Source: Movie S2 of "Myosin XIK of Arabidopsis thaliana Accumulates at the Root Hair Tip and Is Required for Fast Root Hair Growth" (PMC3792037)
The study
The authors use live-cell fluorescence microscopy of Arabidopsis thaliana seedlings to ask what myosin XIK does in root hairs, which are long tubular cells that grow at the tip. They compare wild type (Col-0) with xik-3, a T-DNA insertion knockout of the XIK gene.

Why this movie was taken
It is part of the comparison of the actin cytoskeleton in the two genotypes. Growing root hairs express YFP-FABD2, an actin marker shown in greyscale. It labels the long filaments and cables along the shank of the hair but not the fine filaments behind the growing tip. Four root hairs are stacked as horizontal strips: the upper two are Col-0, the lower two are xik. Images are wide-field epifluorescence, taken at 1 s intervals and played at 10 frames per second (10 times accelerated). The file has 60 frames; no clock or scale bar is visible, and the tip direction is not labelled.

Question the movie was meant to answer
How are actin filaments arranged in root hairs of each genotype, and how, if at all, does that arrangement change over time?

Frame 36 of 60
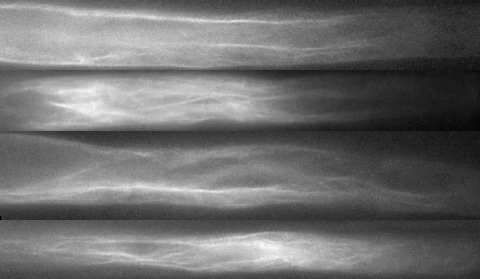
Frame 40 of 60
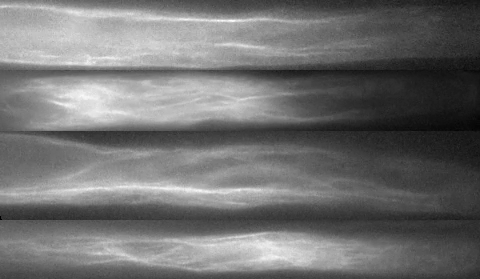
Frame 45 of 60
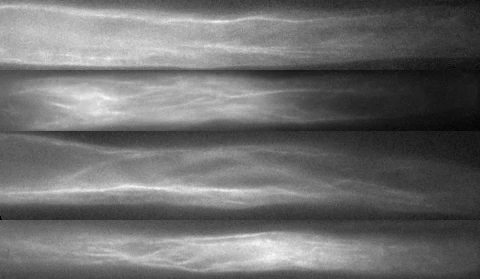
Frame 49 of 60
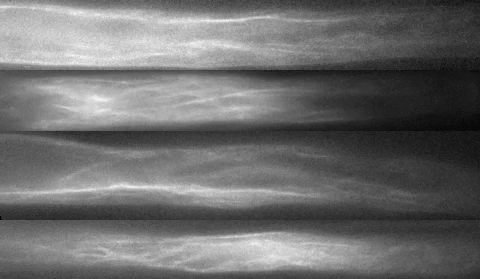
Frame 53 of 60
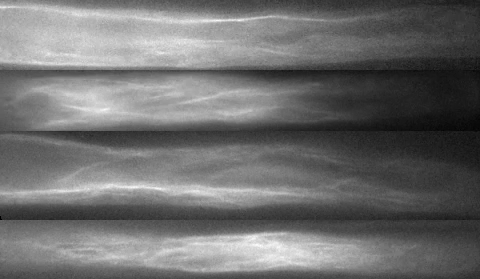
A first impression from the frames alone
Compact actin foci appear where bundles have just lost their course. Frames: the first focus forms beside the remnant of an oblique bundle that loses its longer arched course, looks star-shaped at about frame 36, then spreads and dims. The second forms in the central shank after the lengthwise bundle there has broken into waves and short pieces. I see no equally clear compact focus in the xik hairs. Inference: both could be the same event, with a released bundle buckling or gathering into a tangle, possibly pulled in by motors. The notes treat the foci separately and do not link them to prior bundle breakdown. Two events in one hair cannot establish the link.

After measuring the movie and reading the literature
Two bright actin patches, not one shared event
In one wild-type root hair a small bright actin spot appears for a few seconds while sliding along the cell, but a second, larger patch later differs in size, shape and direction, so the movie does not show that both come from collapsing actin bundles.

What could not be tested comes first. There is one marker, one plane and one compact event, so the cause of the focus is open. My own test for a travelling origin failed for the second focus and is weak for the first.

The first reader saw two foci in one wild-type hair and suggested that both form when a bundle loses its course. One of the two is a compact focus. Near the lower flank a small spot peaks at frame 35, about 7.5 by 12 pixels and a quarter brighter than its surroundings, and it is gone by about frame 43. It is not drift or saturation. While visible it slides at 1.8 pixels per second to the right. A diffuse patch lay on its backward path in frames 24-32, but a patch standing still explains those frames almost as well. The neighbouring bundle is only half lost: its far part dims around frames 31-34, just before the peak, while the part beside the focus brightens. So the reader's timing has some basis, but the order of loss and then focus is not clean.

The second is a patch 34-54 pixels long and 9-14 wide that the focus detector does not pick up. Over its last five frames it moves the opposite way at 3.7 pixels per second. I had thought it was the front of a band arriving from the right, but its path does not extrapolate backwards, so its origin is unknown. Size, shape and direction speak against one shared event; two events could not establish one anyway.

The contrast with xik is not supported. The two xik hairs give 10 and 14 compact detections, the Col-0 hairs 7 and 3; focus 1 is only the strongest single one. The xik detections I viewed sit on or at joins of bundles. The detector works where foci are plain: in Movie S5 it finds none before latrunculin B and up to 27 per frame after it. That movie is too slow to repeat or exclude a 5 s event.

What does separate these four hairs is overall motion: 39% and 36% of coherent kymograph signal moves faster than 1 pixel per second in Col-0, 18% and 14% in xik, though bands overlap. The paper already reports and plots this for 15 and 16 hairs. A brief feature of that moving array, be it a crossing, a tightening or actin around a cargo, is the most economical account (about 60%). What is left as new is one short-lived sliding focus in one hair.

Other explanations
The first four lines are alternatives for focus 1 and (b), (c) can be forms of the best explanation.
(a) A released bundle buckles into a tangle (first reader): about 15% for focus 1. For: distal bundle dims in frames 31-34, focus peaks at 35. Against: a patch was at the place in frames 24-32 and the adjoining part brightens.
(b) Actin-coated organelle or cytoplasmic clump: about 25%. For: steady sliding. Against: changes shape each second; no organelle marker; motion before frame 33 only weakly shown.
(c) Bundle turning along the optical axis, crossing, or passing through focus: about 25%. For: wide field, and nodes in other hairs sit at joins. Against: focus 1 stands apart from the sharp bundle at frame 35. Needs stacks.
(d) Noise, drift, saturation, compression: under 3% for focus 1. For focus 2, much of its look as a discrete object may be display contrast.
(e) Both are one event: under 5%.

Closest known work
Nearest: PMC3792037 (source, opened by passages). Same movie; reports wave-like cable movement reduced in xik. Left as new: only that one compact, sliding actin focus lasting some seconds is visible in one Col-0 hair.
PMC2694364 (opened by passages): GFP-FABD2 in Arabidopsis root hairs with mitochondrial movement; very fine spots appear after cytochalasin D. Same cell type and probe domain; its spots follow a drug.
PMC3953408 (opened by passages): GFP-ABD2-GFP bundles shift between periphery and centre of root hairs, and mitochondria turn round on them. Same sort of rearrangement; no foci in passages read.
PMC3432474 (opened by passages): XI-K:YFP on moving vesicle clusters along F-actin bundles. A possible cargo; no actin focus in passages read.
PMC2504477 (opened by passages): myosin head and FABD2 labelling; patches near nuclei with the myosin probe only.
PMC3545444 (abstract in search only): myosin buckles, fragments and compacts actin in a reconstituted cortex, the mechanism of rival (a).

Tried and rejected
Against my own reading: (1) the held-out extrapolation fails for focus 2 in three windows and for focus 1 in frames 20-25; a still precursor for focus 1 scores nearly as well (0.028 against 0.032). (2) Persistent nodes in xik pass the same extrapolation test at about zero or slow speed (1.9%, 5.4% and 1.9% of windows do as well), so passing it shows persistence, not transport. (3) The frame-shuffle test on frames 20-31 was marginal (0.0256 against 0.0254) and its best slope was only 0.5-1 px/s. (4) A first percentile (99.6) compared the best of 11 positions with single lines and was too lenient; replaced. (5) The free ridge tracker was biased to the right. (6) The moving-blob search put focus 1 top (0.0246), but Col-0 hair 2 (0.0242) and xik (0.0217, 0.0206) were close. (7) Blob linking flagged hundreds of tracks per hair. (8) Window cross-correlation gave mostly small shifts. (9) Kymograph slope ranges over bands overlap between genotypes.

